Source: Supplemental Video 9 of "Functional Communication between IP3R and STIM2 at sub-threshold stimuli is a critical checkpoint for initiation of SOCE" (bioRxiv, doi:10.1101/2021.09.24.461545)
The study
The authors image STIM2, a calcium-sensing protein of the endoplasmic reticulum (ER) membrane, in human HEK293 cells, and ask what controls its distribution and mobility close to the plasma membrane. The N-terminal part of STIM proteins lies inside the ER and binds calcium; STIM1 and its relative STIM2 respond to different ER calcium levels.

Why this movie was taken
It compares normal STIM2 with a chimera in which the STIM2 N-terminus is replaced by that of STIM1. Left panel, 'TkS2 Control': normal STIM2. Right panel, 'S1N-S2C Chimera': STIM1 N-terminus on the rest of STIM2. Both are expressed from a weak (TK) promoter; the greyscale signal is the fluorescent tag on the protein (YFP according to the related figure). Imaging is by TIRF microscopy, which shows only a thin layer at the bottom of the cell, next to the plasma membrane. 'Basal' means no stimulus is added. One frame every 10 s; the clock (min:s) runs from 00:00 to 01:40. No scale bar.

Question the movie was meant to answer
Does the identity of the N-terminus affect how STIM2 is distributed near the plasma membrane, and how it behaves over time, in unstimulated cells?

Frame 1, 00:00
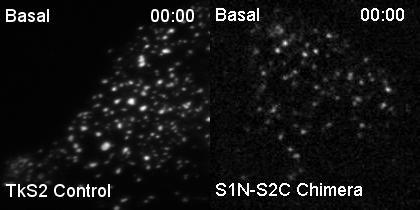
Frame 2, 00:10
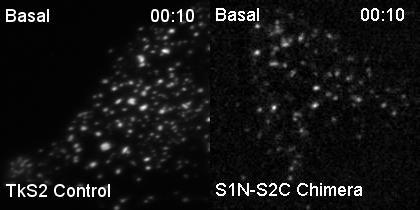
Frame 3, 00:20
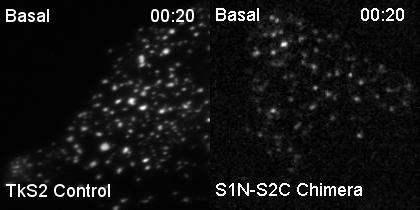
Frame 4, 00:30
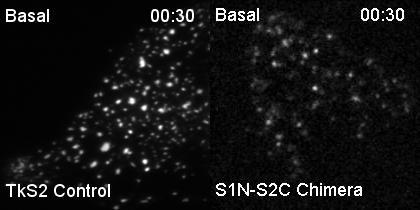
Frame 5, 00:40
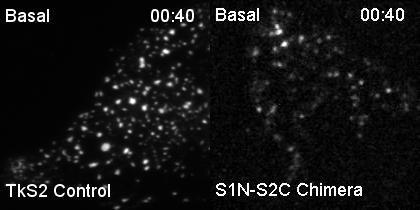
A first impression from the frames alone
The chimera leaves and refills the same near-membrane sites, as if the sites outlast the protein's stay. Seen: about half of chimera puncta are lost within 10 s, yet more than half of new puncta light up where one had been before (about 3% expected by chance, from the earlier measurement). The left-margin site is bright at 00:10, hazy at 00:40, bright at 00:50, hazy at 01:00 and bright at 01:10 to 01:30. Known: STIM proteins are captured at ER-plasma membrane junctions when the luminal domain loses calcium. Inference: the N-terminus sets how long the protein stays, while pre-existing contacts, perhaps held by other tethers or endogenous STIM2, set where it stops. The background asks about distribution and behaviour but does not predict this site memory. ER moving vertically at fixed places is the main alternative.

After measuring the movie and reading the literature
“Mobile” STIM chimera spots flicker at fixed sites
In the one resting cell filmed with a STIM2 protein carrying the STIM1 sensor end, most spots that seem to vanish and wander are brightening and dimming on a largely fixed map of sites near the cell surface that lasts at least 100 seconds; why they flicker is untested.

STIM proteins sit in the ER membrane and gather at ER-plasma membrane junctions when ER calcium falls. The source paper says the STIM2 chimera with a STIM1 luminal end forms resting clusters but none that are immobile, shown by an overlay of two frames one minute apart. The first reader saw spots vanish and reappear where spots had been.

What the claim needs but these files cannot give comes first: no junction marker, luminal ER marker, faster imaging or expression-matched control exists for this cell. The cause of the flicker is untested, and there is one chimera cell.

In that cell the fixed map is clear. About half of puncta are lost in 10 s, and two thirds of new puncta light up within 2 px of an earlier one, against 5-14% by chance. Frame correlation falls to 0.56 in one step, then only to 0.42 by 100 s, and vanishes with a 4 px shift. Recurrence alone would also arise from steady spots crossing a threshold: a static simulation gives 74%. The case for real fluctuation rests on lower correlation (0.56 against 0.86 static, 0.72 for a heavily degraded control), spot-shaped differences, and deep gaps in 53 of 163 cases against 1-11% in the controls. Emptying is partial: 46 of 143 sites go truly dark and return, and none of the four named sites does.

Other movies narrow the interpretation. Strong flicker with strong recurrence at rest appears in 2 of 5: endogenous STIM2, and normal STIM2 without IP3 receptors, which shares the chimera's 10 s correlation but decays further. The STIM1 N-terminus is therefore not shown to be the specific cause. E-Syt2/3 knockdown nearly removes the resting map, but that cell is dim, and it shows a fixed map at 100 µM CCh while still knocked down, so E-Syt2/3 dependence is only suggested. STIM1-tail proteins recur less, yet keep 0.28-0.32 correlation at 100 s, so they are not a clean negative.

Changing protein occupancy is favoured at about even odds. Vertical ER movement is the main rival: core and surroundings brighten together, and junction gaps oscillate during store depletion. A small excess of new spots 2-5 px away allows short hops; none is seen at 5-12 px.

STIM using contacts that already exist is known, as are resting puncta of a similar chimera. What remains is that 'mobile' in the paper's two-frame test includes dimming in place. It is a new case of a known kind.

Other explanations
1. Vertical ER movement at fixed places: 0.3. For: core and annulus brighten together (r=0.54; central burst 0.90); junction gap oscillations described during store depletion (PMC5069484). Against: annulus change is 7% of core change, as spot tails could give; normal STIM2 flickers little, but in another cell and it may itself hold junctions. Not excluded.
2. Noise or threshold crossing of constant puncta: 0.07 as main cause. For: recurrence in static simulations equals or exceeds that observed (74%). Against: correlation 0.56 against 0.86 static and 0.72 with heavy noise; deep gaps 33% against 1-11% (cut 5).
3. Lateral travel of clusters, the paper's reading: 0.1 as main cause. For: excess at 2-5 px; 10 s sampling cannot follow fast travel between fixed stops. Against: same-place recurrence, no excess at 5-12 px.
4. Local density: under 0.02.
5. Dispersal into local haze: 0.03; surroundings fall with the core.
6. Tag blinking or few-molecule statistics in a dim cell: 0.1, as contributor or main cause; no matched control.

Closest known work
Nearest opened: PMC5823543, GRAMD2a pre-marks a subset of E-Syt2/3 contacts later used by STIM1. Same: places exist before STIM arrives. Differs: drug-induced depletion; the passages read do not show repeated resting visits. Left as new: recurrent resting signal at the same places in a cell scored as having no immobile clusters.
Source preprint 10.1101/2021.09.24.461545 (opened): same cell; calls the chimera mobile; return to sites not found.
PMC6267984 (opened): STIM1122, STIM1 luminal and STIM2 cytosolic parts, punctate at rest; no time course in passages read.
PMC5069484 (opened): vertical gap fluctuations in junctions during store depletion; supports rival 1.
PMC5686115 and PMC5702060 (search openings only): immobile IP3R clusters beside junctions; calcium puffs recurring at sites fixed for minutes.

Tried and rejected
First-pass masks touched burned-in text; repeated without text rows, same result. Drift: under 1 px in the chimera; it did inflate decay in file 08 (100 s value 0.13 before, 0.24 after correction). Chance of 3%: replaced by 5-14%. Named sites fully emptying: rejected. Recurrence as sole proof of leaving: rejected, static simulation gives 74%. Flicker specific to the STIM1 N-terminus: not supported (file 08). E-Syt2/3 as a requirement for the map: not established (fixed map at 100 µM CCh in the knockdown cell). File 11 as a clean negative control: withdrawn (100 s correlation 0.28-0.32). Hopping beyond 5 px and haze dispersal: no support. Searches for puncta re-forming at the same places gave no direct match in titles or openings; non-open papers could not be checked.

